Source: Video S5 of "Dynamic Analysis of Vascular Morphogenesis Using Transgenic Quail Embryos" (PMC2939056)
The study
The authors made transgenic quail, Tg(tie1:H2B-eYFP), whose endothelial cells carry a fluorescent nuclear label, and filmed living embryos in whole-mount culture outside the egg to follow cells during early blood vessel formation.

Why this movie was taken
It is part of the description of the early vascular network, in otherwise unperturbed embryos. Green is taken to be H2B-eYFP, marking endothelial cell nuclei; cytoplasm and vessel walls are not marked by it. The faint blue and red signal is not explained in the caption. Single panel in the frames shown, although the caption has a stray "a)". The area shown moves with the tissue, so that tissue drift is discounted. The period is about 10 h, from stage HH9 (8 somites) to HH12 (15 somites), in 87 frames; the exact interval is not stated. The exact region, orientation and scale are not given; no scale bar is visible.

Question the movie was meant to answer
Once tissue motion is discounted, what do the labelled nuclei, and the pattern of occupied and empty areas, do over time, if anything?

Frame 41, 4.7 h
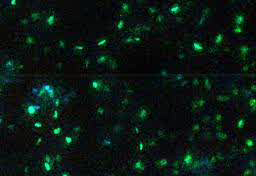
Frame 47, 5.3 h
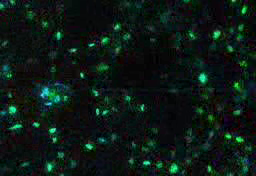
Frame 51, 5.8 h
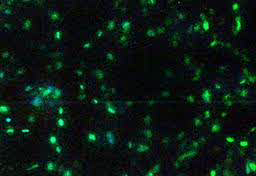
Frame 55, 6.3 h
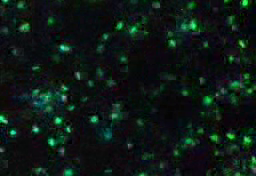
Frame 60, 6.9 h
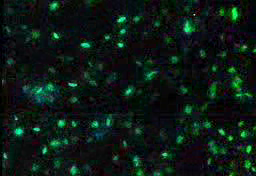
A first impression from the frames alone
The second signal arises as separate spots, gathers into a compact body, flattens, then shrinks toward the left side. Seen: at 4.2-4.7 h several separate second-signal spots form a rough arc among nuclei. By 5.1-5.3 h they form one rounded, granular patch. It spreads lengthwise by 7.1-7.7 h, becomes an oblique streak with a nucleus at its lower end at 8.3-8.4 h, and stays as a smaller bright focus to the end. Established: in other tie1:H2B-eYFP embryos, endothelial clusters shed cells into the blood from HH10. Inference: assembly, deformation and shrinkage would fit a cell cluster that forms and then loses members. A fold or other tissue passing through the focal depth could give the same sequence.

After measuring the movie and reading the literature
A blurry cell patch gathers, breaks, then shrinks
In a growing quail embryo, a bluish patch among vessel-forming cells gathers from spots, breaks up, stretches and shrinks to a bright knot; it is probably a small endothelial cell clump like those seen more clearly in a sister movie, but it is out of focus for most of this time, so whether cells join or leave it cannot be told.

Vessel-forming cells in the early quail embryo make a shifting network of polygons. In Video S5 a bluish patch lies in that network, and the question is whether it is a cell cluster that assembles and then loses members. The decisive tests, separate channels and z-stacks, cannot be run on this file.

The patch is real. Blue area rises from 117 px at frame 36 to 588 px at frame 47, while a control window stays below 50 px. Four parts become one body by frame 45. It then breaks up at frames 52-53, stretches most at frame 55, becomes an oblique streak at 72-74, reaches a minimum at 78 and regrows by 85. Blue spots were already on that side at frames 11-23, so it does not first arise at 37. Colour refreshes every ten frames, limiting timing.

Does it contain cells? Green is unusually bright there in 22 of 22 frames sampled. Resolved YFP peaks beat 95% of random places in 7 of 13 frames up to frame 61, but in 0 of 9 later frames. From frame 60 the patch is among the blurriest places in the field. Movement through focus is therefore a strong rival, and more so because the authors code depth in blue in Videos S7 and S8.

Video S6, with QH1 in red, shows what such a body could be. In all three bodies followed, QH1-positive cells with YFP nuclei form a rounded or oval sac. Two of the three then compact; the third changes little. They come from one embryo and were chosen because they were visible late. In the measured body, area goes from 372 to 1,027 to 299 px, but focus also varies, total YFP does not rise and QH1 falls 45% from its peak. Video S2 shows two compacting bodies without visible assembly, ending as red granules.

I commit to an endothelial cluster partly out of focus, at about 55%. Loss of cells is untested: no cell is seen leaving, and falling signal could be bleaching, focus or loss. Equating the S5 and S6 bodies is inference.

The source paper describes S5 only as rearranging polygons. The nearest paper opened, PMC3667859, reports Tie1-positive clusters eroded by flow. Clusters are thus known; what may be new is the order, sac then compaction, in S6. Tracking nuclei in the original S6 and S5 stacks would decide it: a forming cluster predicts convergence in three dimensions, a focus change predicts nuclei keeping their spacing.

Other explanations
(1) Tissue or a fold passing through focus, with blue as depth code, sufficient alone: about 30%. For: blur; S7 and S8 use blue for depth; nucleus-sized objects change hue, e.g. B/(G+B) 0.51 at f21 and 0.52 at f23, none above 0.5 at f27; all nuclei carry blue. Against: early local YFP excess; S6 bodies. (2) QH1 shown in blue, compatible with a cluster. For: S2, S3, S6 used QH1. Against: blue inside nuclei, S6 shows QH1 red, S5 caption silent; chroma compression weakens this. (3) Debris, yolk or autofluorescence alone: about 12%. For: late patch has no excess of peaks, and S2 bodies end as irregular red granules. Against: early peaks. (4) Codec artefact alone: under 3%; persists across five keyframes. (5) Cluster losing cells into blood, a version of the cluster reading and so overlapping it: about 15%. For: known elsewhere; S6 signals fall. Against: no departing cell seen; S6 peak counts vary 3-9 without trend; S5 regrows.

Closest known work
PMC3667859 (opened): nearest. Same Tg(tie1:H2B-eYFP) quail; immobile Tie1-YFP clusters are eroded by flow over HH10-18 until gone; bright YFP blood cells are QH1+. Same: endothelial clusters, line, overlapping stage. Differs: emphasises dispersal and the tail bud; passages read do not describe a plexus segment becoming a rounded, nucleus-filled sac and then compacting. I did not view its movies. PMC2939056 (opened): source; rearranging polygons only. PMC3195083 (abstract only): quail-chick chimeras on origin of circulating endothelial cells. PMC5882691 (abstract only): chick area opaca clusters form a capillary network, a different fate. PMC7717972 (abstract only): review on aortic hemogenic endothelium.

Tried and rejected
Steady shrinkage: rejected. Nuclear counting in S5 as evidence of gain or loss: rejected, late counts are at or below random and the patch is blurred. S6 brightening as evidence against loss: withdrawn, integrated YFP does not rise. Noise or codec alone: rejected. Drift: first script failed, second inconsistent. Automatic tracks of other S6, S3, S2 blobs jumped in some cases; S6 and S2 bodies were rechecked by eye in fixed crops, S3 was not. First nucleus tracker was lost until f31. Same-embryo match of S5 and S6 not tested. First report said eight searches; the number is six.

